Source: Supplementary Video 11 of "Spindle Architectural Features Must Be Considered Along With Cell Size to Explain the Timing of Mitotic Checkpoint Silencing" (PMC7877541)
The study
The authors made tetraploid clones from human cell lines, including DLD-1 colorectal cancer cells, by blocking cytokinesis with dihydrocytochalasin B. They compare cell size, spindle shape and the timing of mitosis between the clones and the parental cells.

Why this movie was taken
It is the example of the untreated, pseudodiploid parental DLD-1 line, the reference for matching movies of four tetraploid clones. Single panel, live phase contrast with a 20X objective, no fluorescent marker, cells on a glass-bottom dish. One image every 3 min, 29 frames, played at 10 fps. The clock at top right runs from -21 to 63 min; the authors set 0 min at cell rounding of the followed cell. They define mitotic duration as the time from cell rounding to anaphase onset, and score metaphase from when a plate is visible. Yellow arrowheads mark the cell of interest in the opening frame and what the authors track from it in the closing frame. Other cells share the field. Scale bar 25 µm.

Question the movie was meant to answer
How does a parental DLD-1 cell progress through mitosis, and how long do the visible stages take?

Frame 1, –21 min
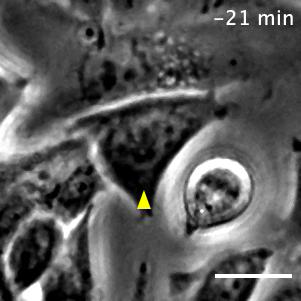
DLD-1 cells are colorectal cancer epithelial cells that grow as flat, adherent islands, and this near-diploid parent sets the reference for the tetraploid clones. To divide, such a cell normally activates CDK1–cyclin B, condenses its chromosomes, loosens its adhesions and rounds up as cortical actomyosin tension and osmotic pressure rise. Rounding makes room for a spindle, which aligns the chromosomes on a plate. The spindle checkpoint delays anaphase until kinetochores are attached, so the time from rounding to anaphase mostly reflects how quickly attachment and alignment are completed. Doubling the chromosomes and centrosomes could alter that time, hence the need for this baseline.

The followed cell has not rounded. It is still spread as a wedge between its neighbours, tapering to a point at the arrowhead, with no bright halo of the kind a tall, rounded cell produces. A faint curved border in its centre probably marks the nuclear edge, and it encloses dark clumps that could be nucleoli or early condensing chromatin; without a DNA marker, phase contrast cannot decide. Since rounding is scored 21 min later, late G2 or early prophase is likely. The haloed, compact cell beside it has nearly rounded but keeps one pointed tail. Dark clumps lie in a loose, uneven band across it, so it may already be aligning chromosomes in mitosis, although one frame cannot exclude a dying or poorly attached cell.

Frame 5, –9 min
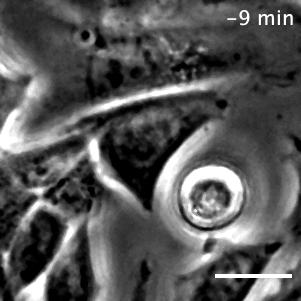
The followed DLD-1 cell is still in its pre-rounding phase: it keeps its wedge shape and contacts with its neighbours, so cortical tension has not yet overcome adhesion. Its left margin has become brighter, perhaps because the edge is thickening, and its pointed tip has drawn back at most slightly. Inside the still-visible nuclear border, dark spots shift a little but persist, with no clear change from coarse to fine texture. Nucleolar dispersal and chromatin condensation could be under way in prophase, but nothing here shows them, and the envelope is probably intact.

The neighbour is probably a mitotic cell ahead of it. It pulls in its tail by about –12 min to become nearly circular, as a contractile cortex losing its last adhesion would do. Its dark clumps form a fairly straight, plate-like band by –18 min, which turns into a crescent and then almost a ring around a lighter centre by –12 to –9 min. A metaphase plate tilting toward face-on view would look like this; a chromosome ring that has not finished aligning is also possible. No furrow is visible, so division is unproven.

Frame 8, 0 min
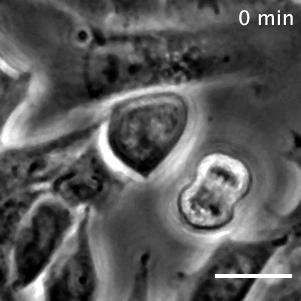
The followed DLD-1 cell is now rounding, which starts the mitotic clock. Between –9 and 0 min it draws in its lateral corner by roughly 12 µm and its pointed tip by roughly 10 µm, fastest from –6 to –3 min, leaving a blunt teardrop that is still tapered at one end. Probably, CDK1-driven loss of focal adhesions frees the margins, as in HeLa cells, where CDK1–cyclin B1 triggers degradation of the integrin activator kindlin (PMC9106588), while RhoA–myosin tension and osmotic pressure pull the cortex taut. The nuclear border, clear at –6 min, becomes hard to trace from –3 min as coarse mottling fills the centre. That fits envelope breakdown and prometaphase entry, although thickening of the cell also blurs detail. No plate is visible.

The neighbour divides. Its dark ring grows more evenly mottled by –3 min, while the cell stays circular; at 0 min it has two separated dark bands, probably sister chromatid masses, and a furrow between them. Its anaphase probably began near or before –3 min, perhaps hidden by a spindle tilted toward the viewer, which must then have swung into the plane of the dish as the cell cleaved.

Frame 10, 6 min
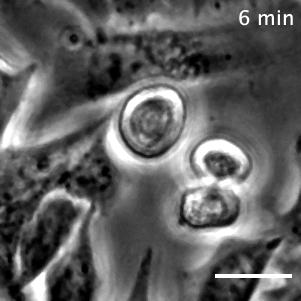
The followed DLD-1 cell completes most of its rounding while probably in prometaphase. Its remaining tip draws back steadily, about 3 µm in each 3 min step, and by 6 min the teardrop has become a slightly oval cell, roughly 21 by 24 µm. The smaller footprint and stronger bright rim fit a taller cell, with cortical tension and internal pressure overcoming the last adhesion at the tip. Its mottled centre becomes a compact oval within a clearer margin, perhaps condensed chromosomes and organelles gathering around a forming spindle. No plate is visible, so alignment is probably incomplete or seen face-on.

The neighbour's furrow closes from a waist of about 14 µm to a narrow junction by 3 min, as expected of an actomyosin ring; abscission cannot be judged. By 6 min one daughter has become flatter-sided with a small corner projection, probably starting to re-adhere, while its sister stays round. Their dark chromatin bands are less distinct, which could reflect decondensation or rotation.

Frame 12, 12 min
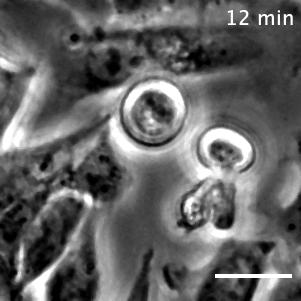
The followed DLD-1 cell finishes rounding and appears to be gathering its chromosomes toward a plate. Its footprint goes from slightly oval to almost circular, about 21 µm across, as expected once cortical tension and internal pressure act evenly around it. Scattered dark clumps at 9 min become a broad, uneven oblique band by 12 min, with brighter granular cytoplasm on one side. This is probably congression: microtubules and motors bring attached chromosomes toward the spindle equator. The band is off-centre and ragged, so I would call this late prometaphase, not yet a clear metaphase, and a tilted spindle or shifting organelles could contribute.

The neighbour's upper daughter stays compact, while its sister becomes irregular by 9 min and two-lobed by 12 min, with a cleft opening from the side opposite the original furrow. That weakens my simple re-adhesion reading. Uneven cortical contraction, blebbing or a second furrow from a multipolar division are all possible; without a DNA marker, the frames cannot decide.

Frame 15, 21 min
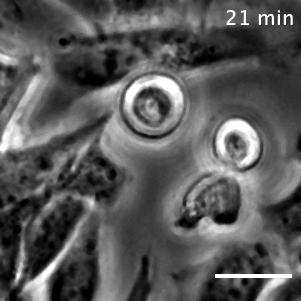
The followed DLD-1 cell remains in mitosis, and its chromosomes are probably still aligning or waiting at the equator on a spindle that has turned. The oblique band sharpens into a fairly straight, plate-like bar at 15 min, the best candidate yet for early metaphase. By 18–21 min it gives way to a dark crescent, almost a ring, around a lighter centre. A plate tilting toward face-on view would do this, since chromosomes often ring the central spindle microtubules; incomplete congression or shifting organelles could also contribute. The cell stays circular, about 20 µm across, without elongation, separated chromatid masses or a furrow, so nothing here marks anaphase.

The neighbour's lower daughter loses much of its cleft, its lobes merging into one flatter, kidney-shaped body. This weakens my second-furrow idea and favours transient cortical contraction followed by re-spreading. Its sister stays rounded and draws slightly away; the bright junction between them fades by 21 min, though abscission remains unproven.

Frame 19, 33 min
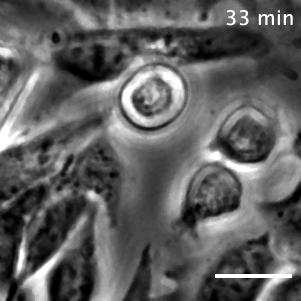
The followed DLD-1 cell reaches a clear metaphase and has probably just entered anaphase. A dark cap on one side of the centre at 24 min narrows to a bar at 27 min and a thin, straight plate at 30 min, turning by roughly 15–20° in the last step and ending within about 5° of the bar seen at 15 min. Its return supports my reading that the ring at 21 min was a tilted plate, and the spindle seems to rock rather than settle steadily toward a new axis. In rounded HeLa cells, cortical LGN and dynein pull on astral microtubules to turn the spindle (PMC7521479); the same is possible here, but nothing in the frames reports it. By 33 min the plate is gone, with dark material on opposite sides of a paler middle, about 10 µm apart and clearer on one side. The cell has lengthened slightly across the former plate, to about 23 by 20 µm. APC/C-driven separase activation would cause this, putting rounding-to-anaphase at about 30–33 min. Another tilt could also hide the plate, and no furrow confirms division yet.

The neighbour's upper daughter loses its bright rim, widening from about 15 to 19 µm as it re-spreads. Its sister's cleft fills into a single dome, so a second furrow now looks unlikely.

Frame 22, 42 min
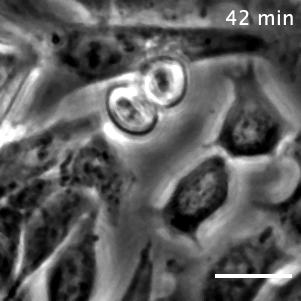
The followed DLD-1 cell divides in two, confirming that the plate's disappearance at 33 min was anaphase rather than another tilt. It has no furrow at 33 min, but by 36 min a deep one leaves two similar daughters, each about 15 µm across and joined at a narrow junction. Each holds a dark bar lying roughly parallel to the cleft, as expected of separated sister chromatid masses. Rounding to anaphase onset therefore stays at about 30–33 min. Midzone signals that activate RhoA and an actomyosin ring would explain such fast ingression. Afterwards change is slower: both daughters stay rounded and haloed, and the lower one becomes oval. Abscission cannot be judged.

The neighbour's daughters, some 40 min past furrowing, spread much further. The upper one pushes a broad process about 10 µm away from its sister, while the lower one flattens into a polygon with pointed corners. Both show mottled central areas, probably reformed nuclei. Polarised, actin-driven protrusion with new adhesions fits this return to interphase shape.

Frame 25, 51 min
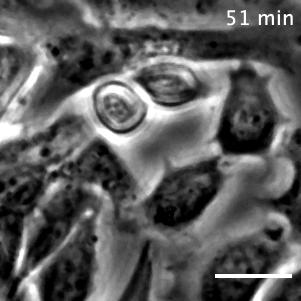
The followed DLD-1 cell's daughters are leaving mitosis, at unequal speeds. The upper one dims its bright rim by 45 min, gains a pointed corner by 48 min, and by 51 min is lens-shaped, about 20 by 13 µm. That fits falling CDK1 activity, which relaxes the mitotic cortex and lets adhesions reform. Its sister stays rounded and haloed, about 17 µm across, but its dark bar broadens into a bordered oval with dark spots, probably a reforming nucleus with decondensing chromatin; rotation could contribute. The sisters draw apart by about 4 µm and a bright gap replaces their narrow junction, although a thin midbody bridge could persist unseen.

The neighbour's daughters, over 50 min past anaphase, keep remodelling. The upper one broadens its process, and distinct dark spots appear in its nuclear area, probably reforming nucleoli. The lower one withdraws its bottom point while extending sideways and putting out a small spike, so protrusion is being redirected rather than simply increasing.

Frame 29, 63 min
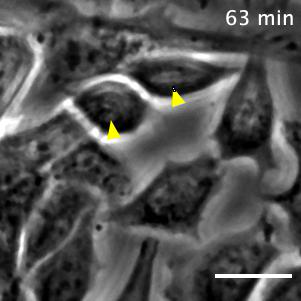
The followed DLD-1 cell's two daughters both return to a flat, adherent shape, completing a visibly bipolar division. The upper one leads: it sends a pointed extension toward the neighbour's upper daughter from 54 min and stretches from about 20 to 33–35 µm long. Its sister loses its bright rim by 54 min while still nearly round, then turns angular at 57 min and reaches about 23 µm across by 63 min, a lag of roughly 6–9 min. Both darken as they thin. Falling cortical tension, Rac-driven actin protrusion and new adhesions would explain this. Unequal access to free substrate or neighbours may set the lag. Reforming nuclei remain indistinct, and abscission cannot be judged.

The neighbour's upper daughter tapers its process against the cell beyond, while its sister flattens further into the island.

For this parental cell, rounding to anaphase took about 30–33 min, the furrow appeared by 36 min, and re-spreading was well advanced by 63 min. Plate onset is less certain: possibly 15 min, with a bar again at 27 min and a sharp plate at 30 min.

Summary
A DLD-1 cell rebuilds its cortex, adhesions and nucleus to divide. CDK1 activity normally loosens adhesion (PMC9106588) and stiffens the cortex, kinetochores attach to the spindle, and the checkpoint holds anaphase until they have. The followed cell was a spread wedge from –21 to –9 min, with a visible nuclear border and no clear change in nuclear texture. It drew in its corners between –9 and 0 min, while its nuclear border became hard to trace. It was nearly circular by 12 min, with dark material gathering into a ragged band. A plate-like bar appeared at 15 min, turned into a ring at 18–21 min, and returned as a bar at 27 min and a thin, straight plate by 30 min. The plate had split by 33 min, and a deep furrow at 36 min left two similar daughters. Falling CDK1 activity probably let them re-spread: one dimmed from 45 min and the other by 54 min, turning angular at 57 min. A neighbour, already mitotic in the opening frames, had divided about 35 min earlier, and its daughters flattened in turn.

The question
The movie answers the question partly: clearly for rounding, anaphase and cleavage, less so for chromosome stages. Rounding (0 min) to anaphase onset took about 30–33 min, bracketed by the plate at 30 min and separated masses at 33 min; the furrow at 36 min confirms it. Metaphase is uncertain. Counting from the 15 min bar, prometaphase would last about 15 min and metaphase 15–18 min; counting from the bar's return at 27 min, metaphase would be only about 3–6 min. The first count is plausible, because the neighbour's bar also turned ring-like before division, and in the matching movie of the S2 clone a long-lasting straight plate did the same shortly before cleavage. Envelope breakdown, near –3 to 0 min, and abscission cannot be timed without markers. Daughters were still spreading at 63 min. This is one cell, so it gives no spread for the parental line and cannot by itself show how tetraploid clones differ.

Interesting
The plate seemed to rock: bar at 15 min, ring at 21 min, then a 15–20° turn between 27 and 30 min that brought it back within about 5° of its 15 min angle. The neighbour passed from bar (–18 min) to ring (–12 min) and cleaved in the plane of the dish at 0 min without its plate visibly returning. Cortical dynein and LGN, which turn spindles in rounded HeLa cells (PMC7521479), may be responsible, as may rolling of the whole cell or, for the ring, incomplete alignment. I am fairly confident of movement, but not of its cause. Labelled histone and tubulin in 3D, with LGN or dynein inhibition, would test it.

The sisters re-spread unequally, with a lag of roughly 6–9 min. The lag itself is clear. Local contacts or free substrate could explain it, as could unequal inheritance of adhesion or cortical components. Isolated cells on uniform micropatterns, imaged with labelled paxillin and myosin, would separate these.

The neighbour's lower daughter became two-lobed at 12 min, and its cleft filled by 33 min. Transient cortical contraction during mitotic exit is likely: in the S2 clone movie one daughter also became lobed just after cleavage and rounded up again within about 10 min. A failed extra furrow is less likely but matters here, because regression could leave a binucleate cell. I am moderately sure. Myosin, anillin and DNA markers would distinguish them.

